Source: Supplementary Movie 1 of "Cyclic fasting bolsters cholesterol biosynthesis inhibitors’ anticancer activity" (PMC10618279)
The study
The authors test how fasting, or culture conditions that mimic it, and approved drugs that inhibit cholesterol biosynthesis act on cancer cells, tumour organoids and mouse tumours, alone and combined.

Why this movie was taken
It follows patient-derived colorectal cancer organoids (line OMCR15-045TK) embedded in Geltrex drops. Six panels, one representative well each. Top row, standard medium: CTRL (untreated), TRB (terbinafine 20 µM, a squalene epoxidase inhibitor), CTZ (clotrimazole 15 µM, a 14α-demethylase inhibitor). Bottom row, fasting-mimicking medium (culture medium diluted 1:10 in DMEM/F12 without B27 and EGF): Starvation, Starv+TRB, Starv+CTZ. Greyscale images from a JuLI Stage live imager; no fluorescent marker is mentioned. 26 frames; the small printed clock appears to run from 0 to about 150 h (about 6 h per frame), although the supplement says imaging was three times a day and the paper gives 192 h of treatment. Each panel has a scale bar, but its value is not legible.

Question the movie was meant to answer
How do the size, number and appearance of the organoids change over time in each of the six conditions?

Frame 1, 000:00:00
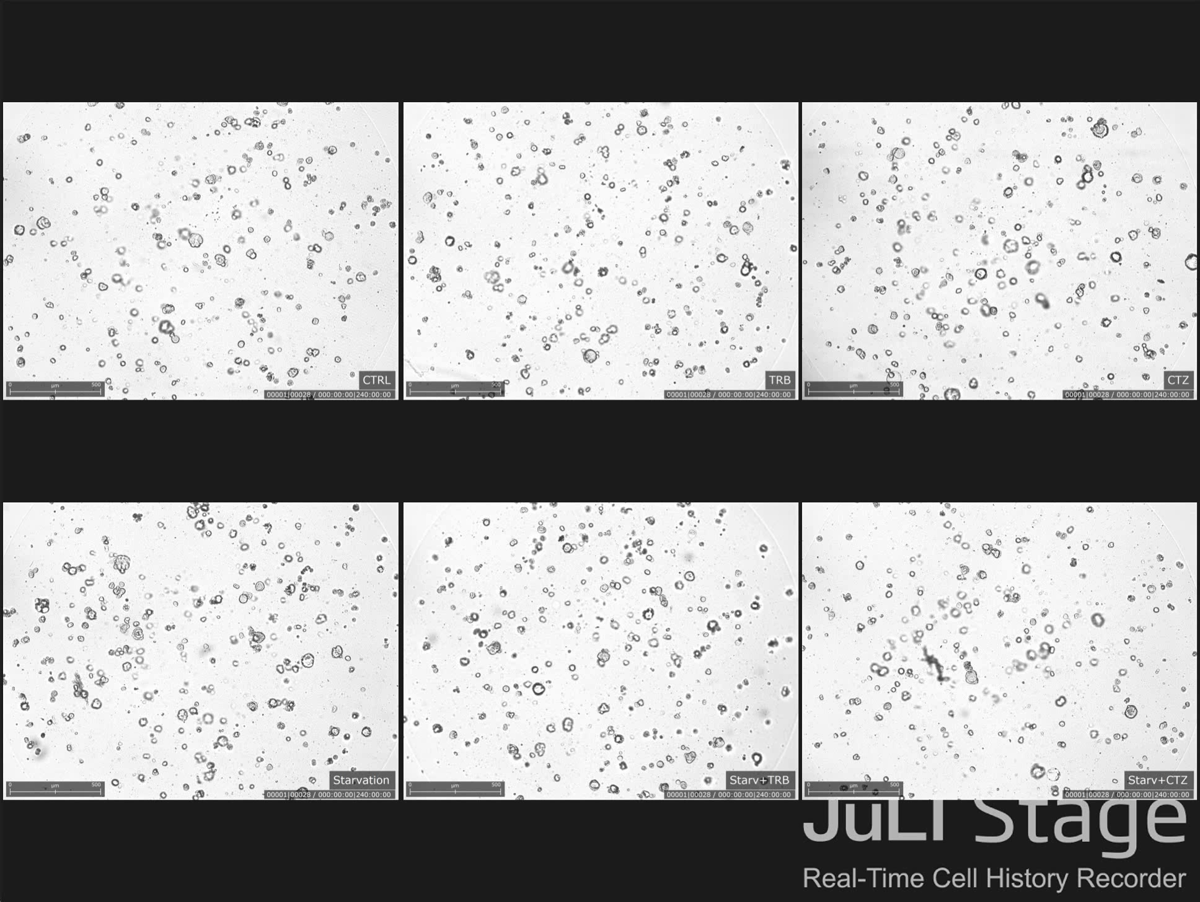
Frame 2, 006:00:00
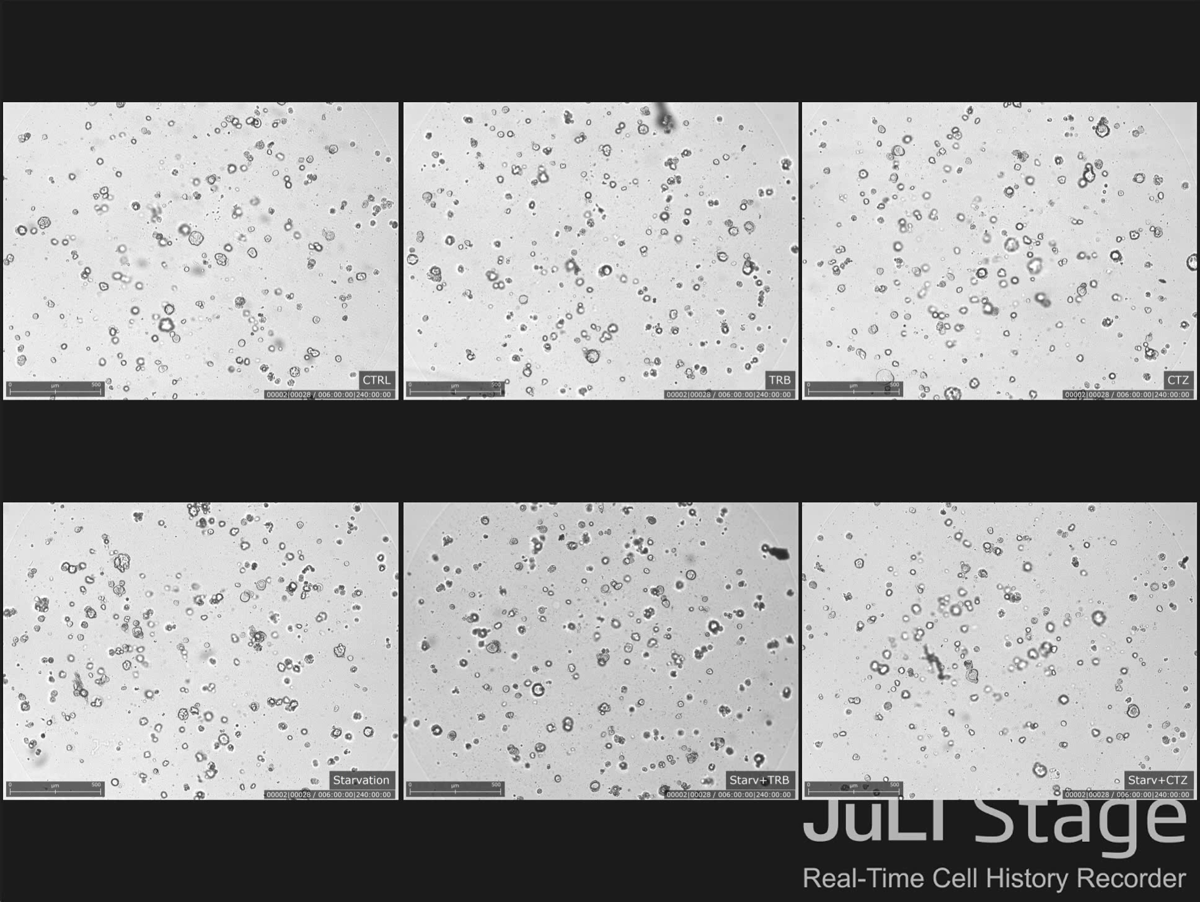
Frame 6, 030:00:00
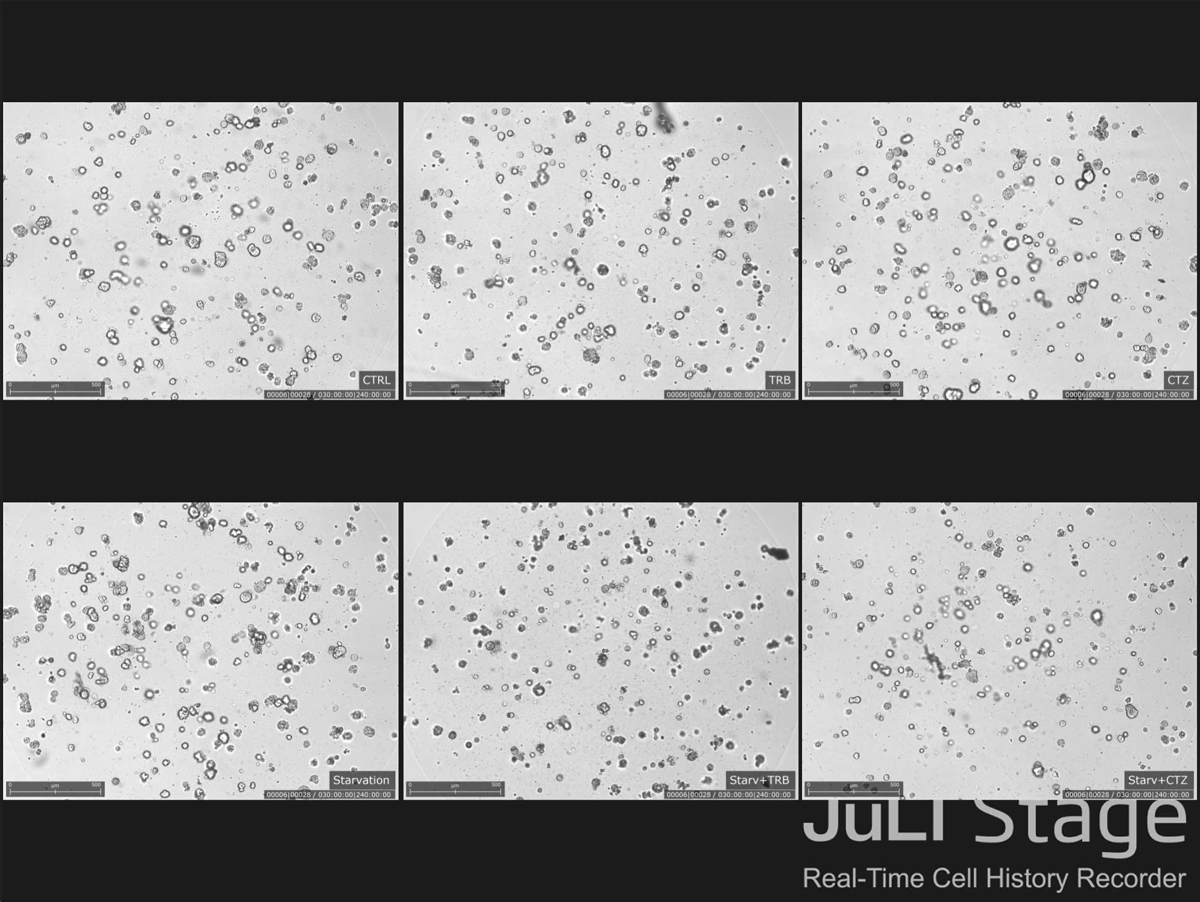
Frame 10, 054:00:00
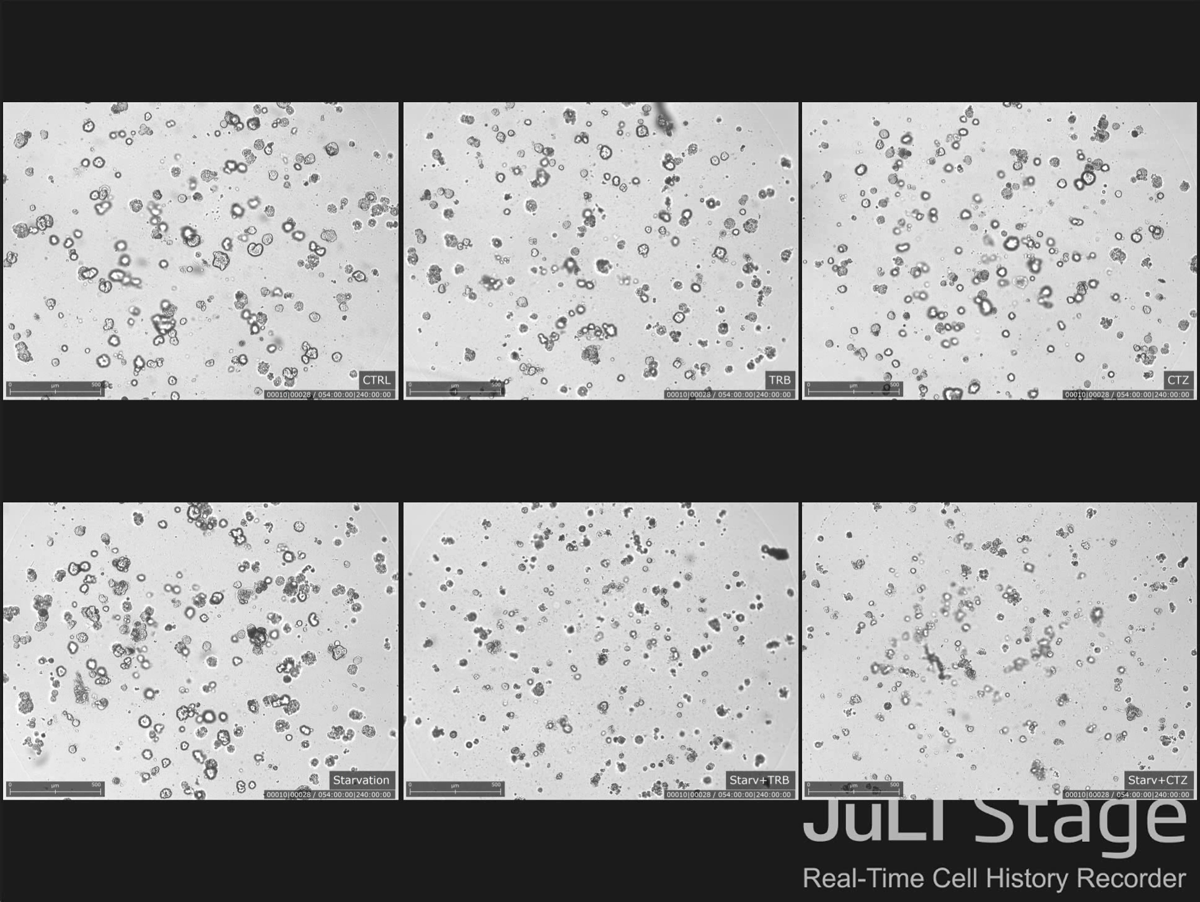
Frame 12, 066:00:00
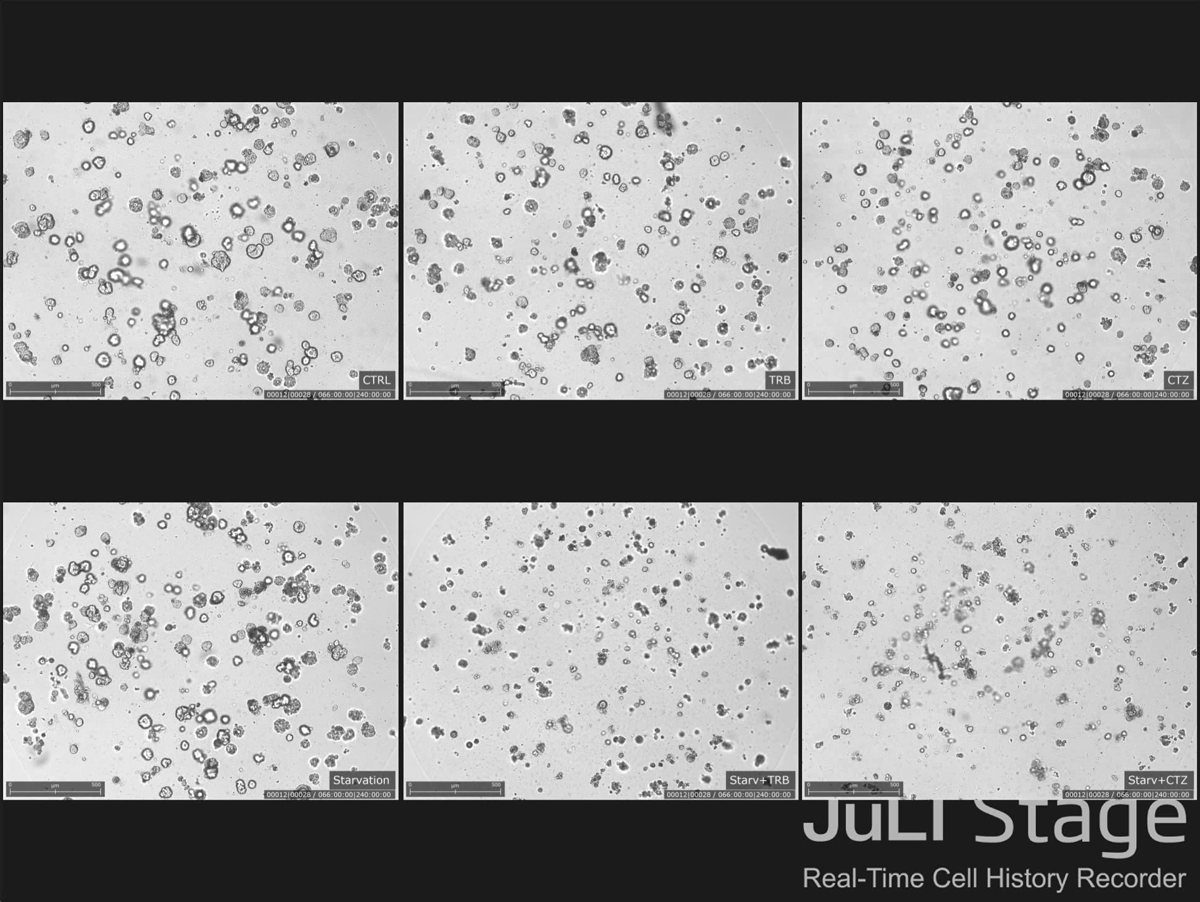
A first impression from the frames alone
Terbinafine plus starvation changes organoids within about 6 hours, which seems fast for sterol depletion. By 6 h fewer of the larger Starv+TRB organoids keep bright centres, and by 30 h the population is compact, knobbly and has gained no area. Neither Starvation nor TRB alone does this. Membrane cholesterol and esters should normally buffer cells for a cycle or more, so the early phase could instead reflect squalene build-up, acute membrane or lipid-droplet stress, or a higher free drug concentration in diluted medium with less B27 albumin to bind it. The last option would make part of the synergy pharmacokinetic. The 6 h frame in this well is dim, so the exact onset is uncertain, but the change persists after the well brightens.

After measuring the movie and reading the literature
Starved, terbinafine-treated organoids stop growing and darken early
In one filmed well, starved tumour organoids given terbinafine largely stopped growing within a day or so and many lost their bright hollow centres, but terbinafine alone does the second thing too, an optical jump blurs the claimed 6-hour onset, and the movie cannot say why it happens.

Colorectal tumour organoids often grow as hollow balls that look like bright-centred rings. The first reader saw rings darken within 6 h when terbinafine was combined with starvation, judged it unlike either treatment alone, and thought it too fast for sterol depletion.

Two tests went against this. First, terbinafine alone does it too. Counting from frame 2, Starv+TRB kept 24/45 rings at 30 h and TRB 29/43 (p=0.20); only the frame-1 count separates them (25/53 vs 31/44, p=0.024). Second, 6 h is when the well dims from 244 to 200 and halos at the field edge jump more than in any other well and stay raised. The 6 h losses are peripheral (inner 24/25 kept, outer 20/32), and the readout is blur-sensitive. Persistence after brightening therefore does not clear the artefact. Replicate wells and z-stacks do not exist here, and extreme assumptions about untracked rings would erase the differences.

What stands: close-ups show real remodelling into compact, knobbly masses, and losses after 6 h clearly exceed Starvation (24/45 vs 44/49 kept at 30 h). Growth is the firmer result. Only 7/52 Starv+TRB rings grew by more than 20% by 54 h, against 29/39 in TRB, 34/38 in Starvation and 20/33 in Starv+CTZ. Total area confirms it (0.96 at 30 h vs 1.25 in Starvation), with separation from about 18 h, not 6 h.

Lumen loss and the stall are separable. In TRB and Starvation, organoids that lost lumens grew on (11/14 and 7/7); in Starv+TRB even those keeping lumens stalled (5/28 grew). Early lumen loss is thus neither death nor a needed step.

The cause is untested. The paper attributes the synergy to cholesterol depletion, near zero at 24 h in Capan-1 cells; reviewer 3 objected by conservation of mass and the authors invoked efflux. Serum restores Capan-1 cells, which would also fit a free-drug effect, but hormones partly rescue without serum. Squalene toxicity enhanced in serum-free medium is published for another SQLE inhibitor (PMC6327044). Starv+CTZ keeping 33/39 rings fits that, but potency was not matched.

Fig. 1g already plots the stall; Supp. Fig. 3c was unavailable. What may be new is sub-day timing in one well: a modest, fragile extension of a known effect.

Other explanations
1. Optical/focus artefact explains much of the 0-6 h step (about 45% for that step, about 10% for the whole 30 h change). For: background and halo step, peripheral loss, blur sensitivity. Against: losses continue after frame 2 (24/45 at 30 h); shapes change; entering later dim frames 13 and 21 keeps 18/21 and 14/19, about the local rate. Edges in this well sharpen, so my blur test is not the same optical change.

2. Terbinafine alone explains the lumen loss, with no added effect of starvation on lumens (about 35%). For: no significant difference from TRB from frame 2; inner field equal at 30 h, 15/21 vs 9/13. Against: outer field 10/32 vs 22/31, p=0.002, though that is where the halo artefact is.

3. Squalene build-up, boosted by serum-poor medium (about 20% as main cause). For: PMC6327044 reports this for NB-598, not atorvastatin; Starv+CTZ keeps 33/39 ringed at 30 h. Against: apoptosis there was most apparent at 72 h; statins and azoles also synergise here.

4. Higher free terbinafine (about 25% as contributor). For: milder TRB form; FMCC lacks B27; serum, not glucose, restores Capan-1. Against: hormone add-back partly rescues without serum (p=0.0127), as do active AKT/STAT3. Not measured; B27 albumin is background knowledge.

5. Fast sterol depletion (about 25%). For: Capan-1 cholesterol near zero at 24 h; cholesterol-MβCD attenuates. Against: reviewer 3's conservation-of-mass objection, answered with efflux; nothing measured at 6-12 h.

6. Acute membrane or off-target stress (about 15%): no direct evidence.

3-6 are overlapping judgements.

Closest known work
Nearest: PMC10618279 (source; opened): same organoids and growth stall, daily size only. Left as new: sub-day timing of lumen darkening, and that the stall occurs with or without lumen loss, in one well.

PMC6327044 (opened, passages): nearest mechanism; NB-598 toxicity through squalene, heightened in serum-free medium; differs: lung neuroendocrine cells, 24-72 h, other drug.

PMC10496509 (opened, passages): terbinafine lowers colorectal cancer cell viability, cholesterol rescues wholly or partly; differs: cell lines, no fasting medium.

PMC9170716 (opened, passages): drugs move colorectal organoids along size and cystic/solid axes; differs: not terbinafine, fasting or hourly.

PMC10937908 (not opened; search listing): lumen size as fluid-transport readout; a caution only.

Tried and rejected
Rejected: 'neither Starvation nor TRB does this'. Rejected: my own reading that lumen loss without regrowth is the mark of the combination, because lumen-keeping organoids also stall. Rejected: dimming as sole cause. Not resolved: focus shift. First untracked segmentation was noisy and its printout cut off; a check gave no output and was rerun as a check. Tracking loses growing or merging organoids in the other wells; counting those as lost removes the differences, an extreme case. The gap to CTZ narrows at 60 px (17/24 vs 15/37 at 30 h, p=0.035). Lost groups are small in CTRL (4), Starvation (7 tracked) and Starv+CTZ (3). Searches for terbinafine-albumin binding, rapid SQLE toxicity and organoid lumen loss gave no direct match.

